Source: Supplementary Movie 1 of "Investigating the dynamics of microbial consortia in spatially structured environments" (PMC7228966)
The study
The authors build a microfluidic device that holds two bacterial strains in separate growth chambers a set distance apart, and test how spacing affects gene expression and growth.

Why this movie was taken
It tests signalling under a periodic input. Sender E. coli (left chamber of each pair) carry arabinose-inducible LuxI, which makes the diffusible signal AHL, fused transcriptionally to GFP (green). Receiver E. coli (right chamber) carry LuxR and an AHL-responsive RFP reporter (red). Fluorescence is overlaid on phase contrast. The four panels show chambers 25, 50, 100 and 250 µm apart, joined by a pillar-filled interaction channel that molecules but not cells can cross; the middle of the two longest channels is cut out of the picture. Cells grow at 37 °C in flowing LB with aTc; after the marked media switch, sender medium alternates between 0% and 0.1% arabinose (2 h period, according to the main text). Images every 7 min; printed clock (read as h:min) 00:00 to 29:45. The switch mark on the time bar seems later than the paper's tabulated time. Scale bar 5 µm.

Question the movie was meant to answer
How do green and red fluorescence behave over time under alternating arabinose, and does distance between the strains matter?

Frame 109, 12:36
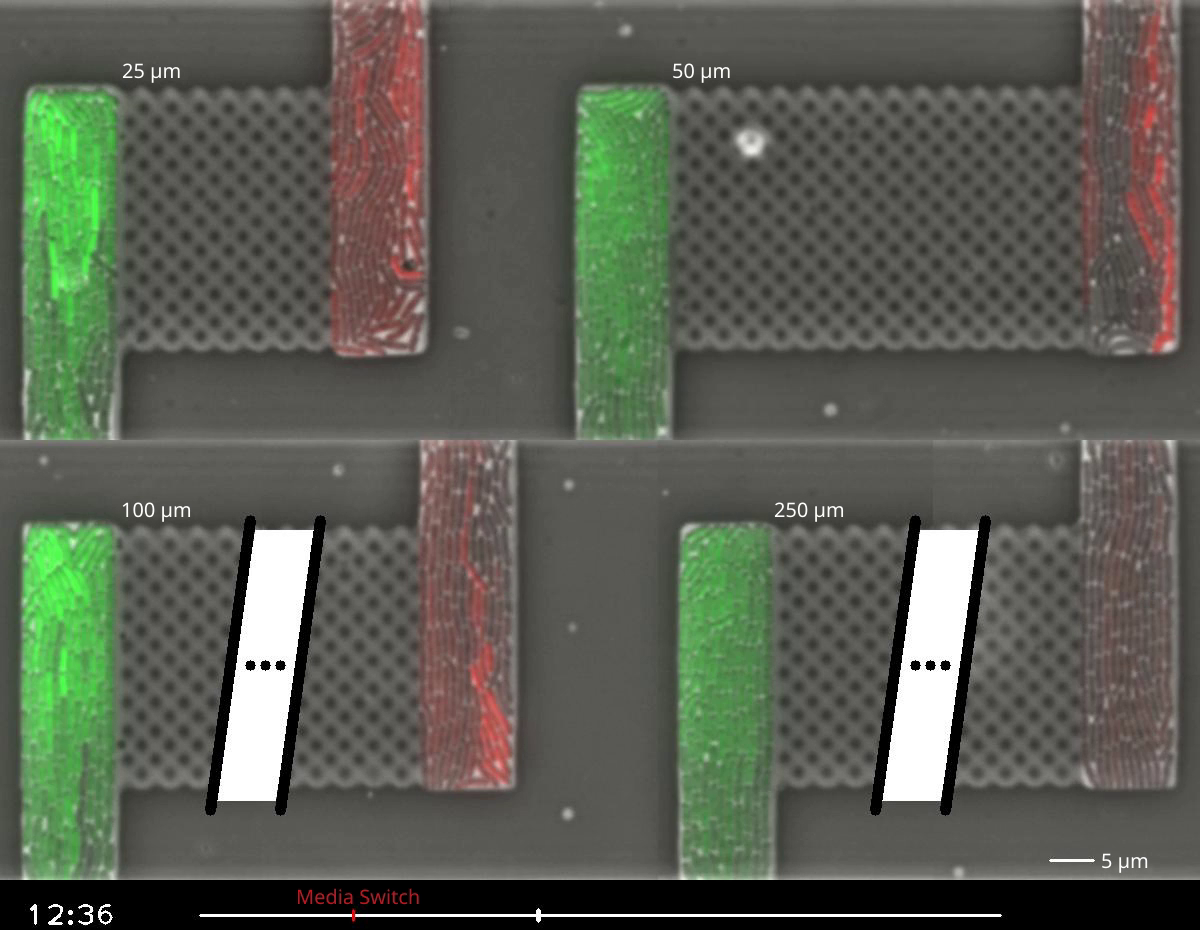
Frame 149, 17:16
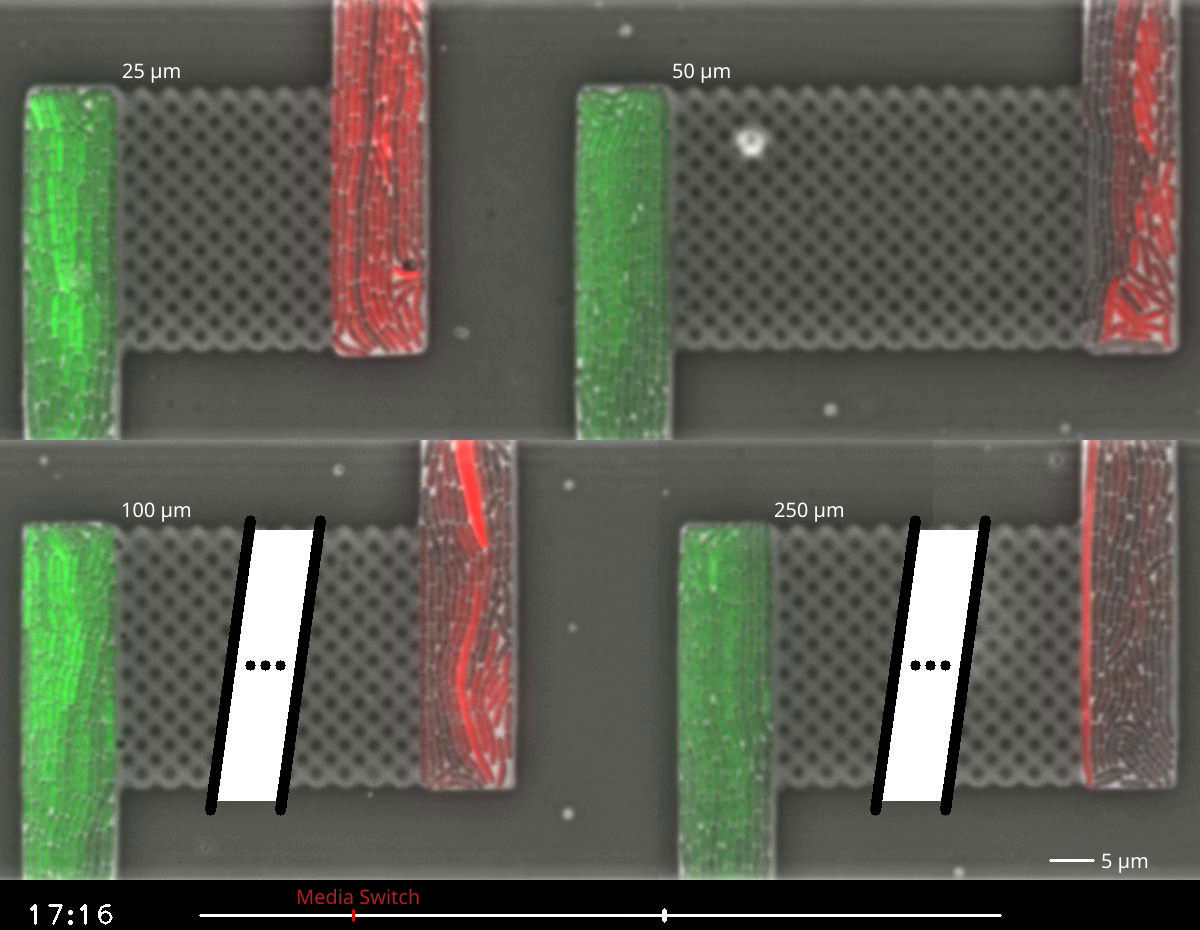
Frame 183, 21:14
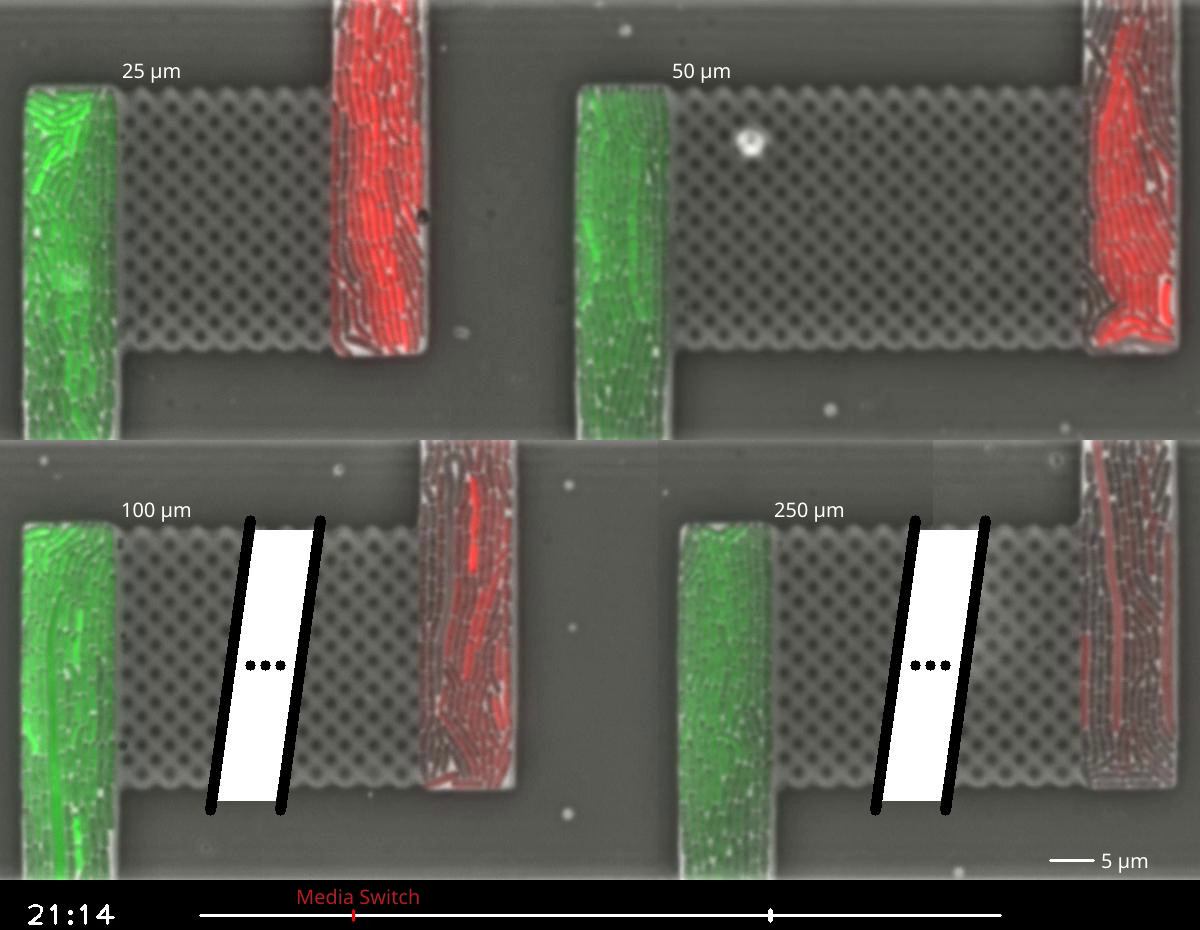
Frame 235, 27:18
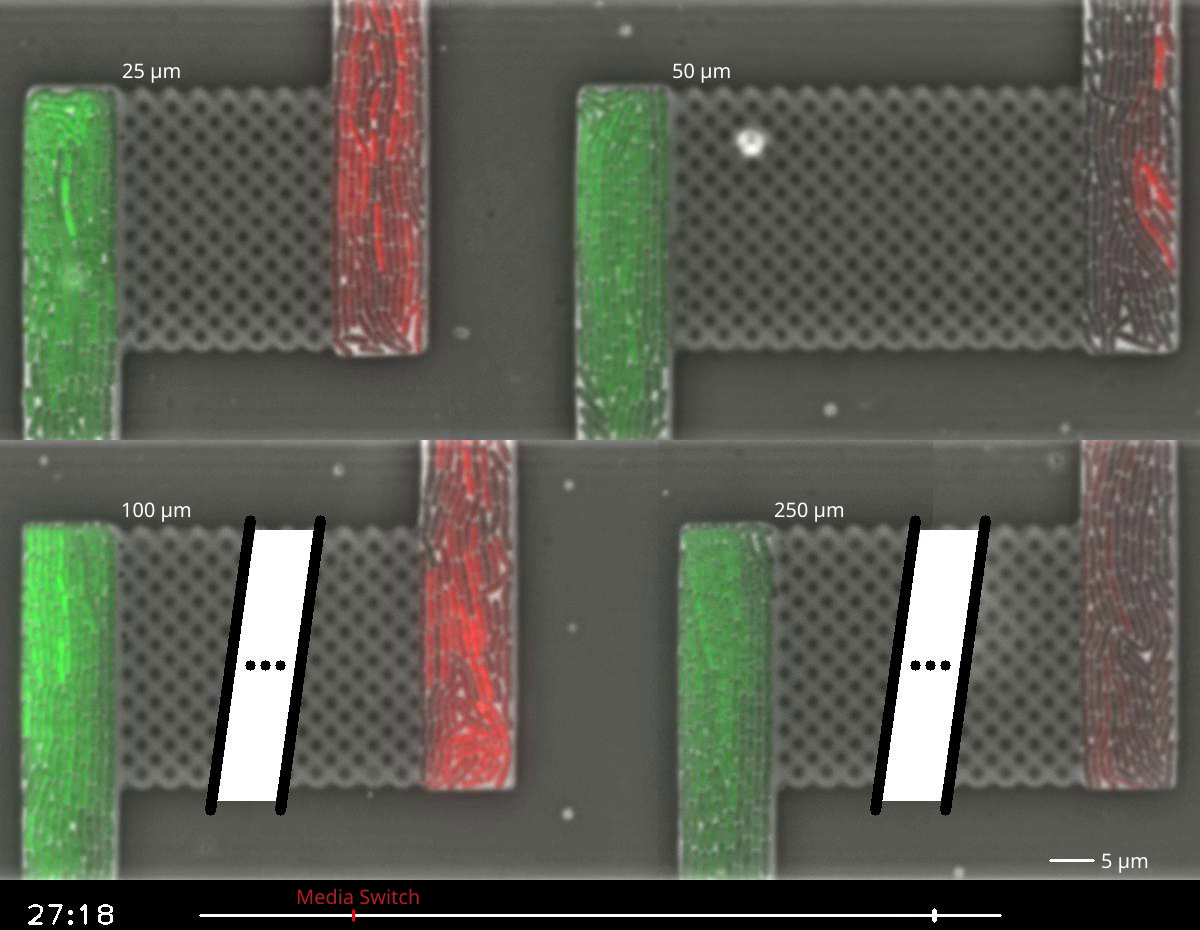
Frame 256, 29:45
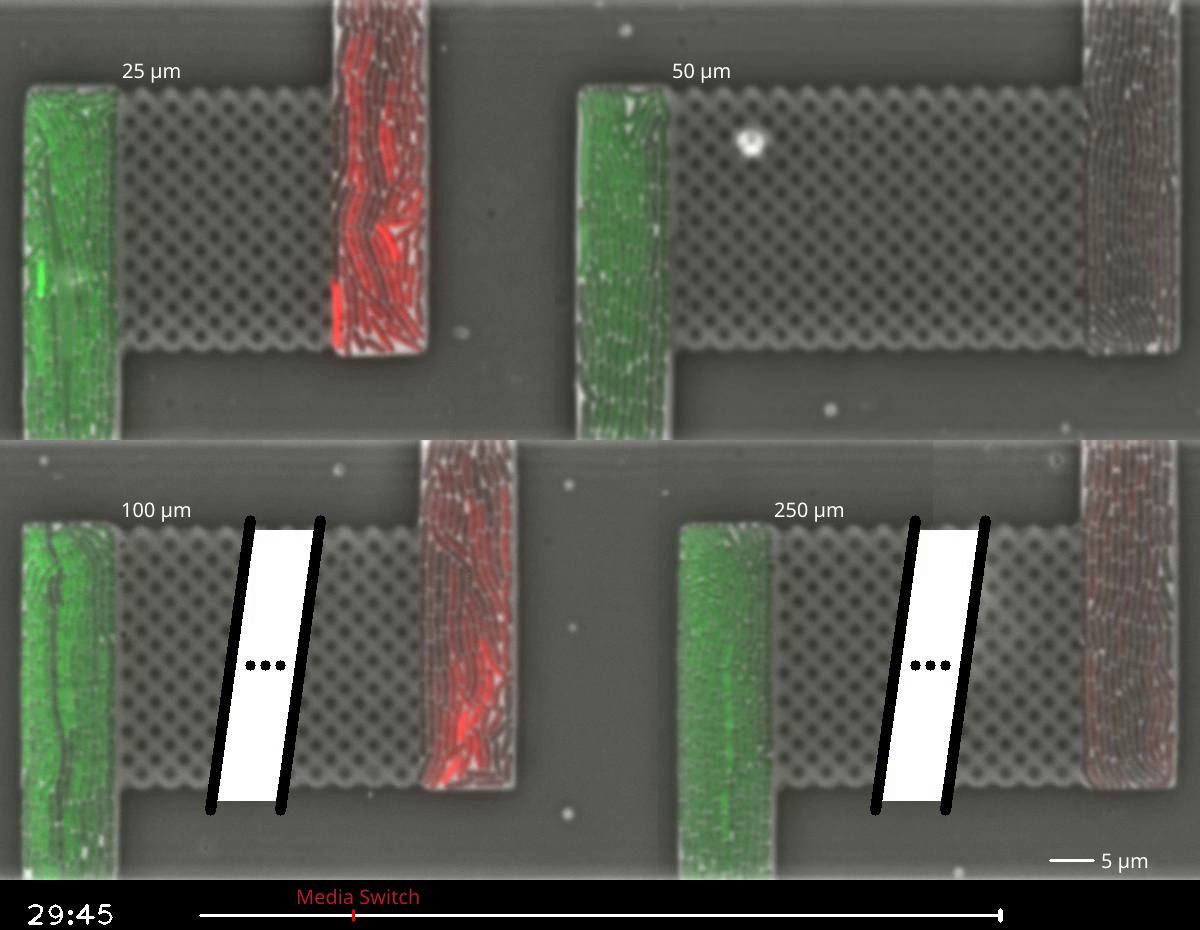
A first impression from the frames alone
Responding receivers expand, then are replaced by a non-responding lineage that starts at the closed end. Seen: RFP responders spread through the closed end and column by 21:14. A dark wedge appears at the middle of the end wall near 22:00, splits them into two flanks, and the last responders leave by 28:49. The remaining cells stay flat through a new sender GFP pulse while the more distant receivers still pulse. Known: in a chamber with one open end, closed-end cells are the ancestors of the whole column, so a change there can sweep. Inference: the dark cells have lost LuxR or reporter function, by mutation or plasmid loss, and chance position or relief from burden carried them through. The two reversals in one chamber (dark to bright to dark) argue against a simple steady fitness advantage.

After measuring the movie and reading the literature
Dim bacteria at the wall retake one chamber
In one of four receiver chambers, bacteria that responded strongly to the signal filled the column and were then replaced by weakly or non-responding cells, apparently from a dim layer lying against the dead-end wall that buckled outward.

What cannot be settled comes first: I did not track cells individually, no movie has a neutral-marker control, and nothing here identifies a mutation. The case is one takeover in one of four receiver chambers.

In the 50 µm receivers the population reverses its character twice. At the first pulses most closed-end cells barely make RFP while some in the corners do. Responders from the right corner spread until about 92% of chamber pixels are red near 20-22 h, then vanish: 33% by 26 h, none by 29 h. The paired sender and all three other receiver chambers keep pulsing on the same display, so this is not bleaching or loss of input. The first reader's observation stands.

Its origin story needs changing. A pale, dim layer lies on the end wall beneath the red cells from about frame 116 to 188, roughly 8.4 h. At frames 125-170 at most 5% of wall-row pixels are red, against 50-100% just 1.7 µm higher. The dark wedge is this layer lifting off the wall in two steps. Dim cells had been emitted there before the red episode, so the dim state was probably buried rather than newly arisen. Several measurements limit this: red reached part of the wall at frames 110-117, the layer is not free of red, its texture changes over hours, and other dark cells enter along the pillar side.

The late cells are only partly flat. At the last pulse 19 of 44 blocks rise by at least one grey level, but a middle lane does not. The mean follows the sender (r=0.83) and 250 µm receivers (0.78), less so the 25 and 100 µm ones (0.44, 0.46), over a single pulse. Low gain and no gain may both be present. Plasmid loss is unlikely because receptor, reporter and drug resistance share a plasmid under selection.

Dark regions move faster, 0.129 against 0.09, but the redder side is slower even before induction; controlling for position removes the effect at 50 µm, though not at 100 µm. Position is sufficient here; a fitness contribution is not excluded.

The paper reports chamber averages (Supplementary Fig. 7 read as caption only), and I found no mention of this. Closed-end founder control is known, as is loss of burdensome circuits. What is left as new is a single reversal of a near sweep from a wall layer. In movie 2 one of two closed ends examined shows buckling, without takeover.

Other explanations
1. Complete plasmid loss. Against: LuxR, RFP and CmR share one ColE1 plasmid, receiver media contain 25 µg/mL chloramphenicol, and dark regions move at normal growth speed. For: a middle lane shows no residual pulse; neighbour cross-protection is not excluded. About 7%.
2. Mutation in luxR, promoter or RFP, or reduced copy number, leaving drug resistance intact. Fits growth under selection and a weak or absent pulse. About 50-55% as the basis of dimness; dim cells existed by the first pulse, so it need not have arisen near 22:00. Not testable here.
3. Relief from RFP burden. For: raw 0.129 vs 0.09 and a cost in the 100 µm chamber. Against: nil at 50 µm within column, and bright cells expanded for hours. Slow growth also concentrates stable RFP. About 25% as main driver.
4. Sender failure or local AHL loss. Sender GFP pulses on, and bright cells coexist beside dark ones. About 5%; AHL was not measured.
5. Display threshold, bleaching, focus, saturation. 3 of 3 other receivers keep pulsing. <3% for the takeover; clipping may hide part of the dim response.
6. Invasion along the left wall or from the interaction channel. Dark cells push in at f179-190, and the paper lists cells entering interaction channels as an exclusion reason. About 30% as an important contributor; it does not explain the central wedge.
7. A new dim variant arising within the layer, rather than descent from the early dim cells. Not excluded, about 15%.

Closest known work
Nearest opened: PMC10718426 (passages). It reviews one-exit pushing queues in which closed-end founders stay and all cells become their progeny; its own model is a two-ended single lane and it notes rare crossing between lanes in wider channels. Same: position decides ancestry and blunts fitness. Left as new: one observed case in which an almost complete sweep reversed, apparently from a layer lying across the dead end.
PMC11269670 (opened, passages): burdensome plasmids breed escape mutants; a LuxR-GFP quorum receiver part is listed at about 15-17% burden. Differs: batch growth, no spatial takeover.
Koldaeva et al. 2022, PMC8944277 (cited in a check, not opened): loss of lineage diversity in open microchannels.
PMC13674858 (abstract only): lanes, fixation and inter-lane invasion in open-ended channels.
PMC9653230 (abstract only): stress and alignment of confined growing rods.
PMC11813585 (abstract only): non-functional mutants spread in engineered populations.
PMC7935883 (abstract only): single-cell plasmid copy number.

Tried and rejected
Frame correlation to prove the wall layer stayed still: higher than the layer above for much of f160-190 but about 0 over 40 frames, so stasis and persistence of individual cells are not claimed. Raw growth advantage of dark cells: not accepted as fitness, since the redder side is slower even before induction and the effect vanishes within column at 50 µm, though it survives at 100 µm. 'Stay flat' for all remaining cells: narrowed, flat in a middle lane but rising in 19 of 44 blocks. Plasmid loss: disfavoured, not excluded. Movie 2's buckling filament as a repeat: rejected, it was expelled. My earlier claim that responders 'never displaced' the dim cells from the wall: withdrawn, red touched part of the wall at f110-117.

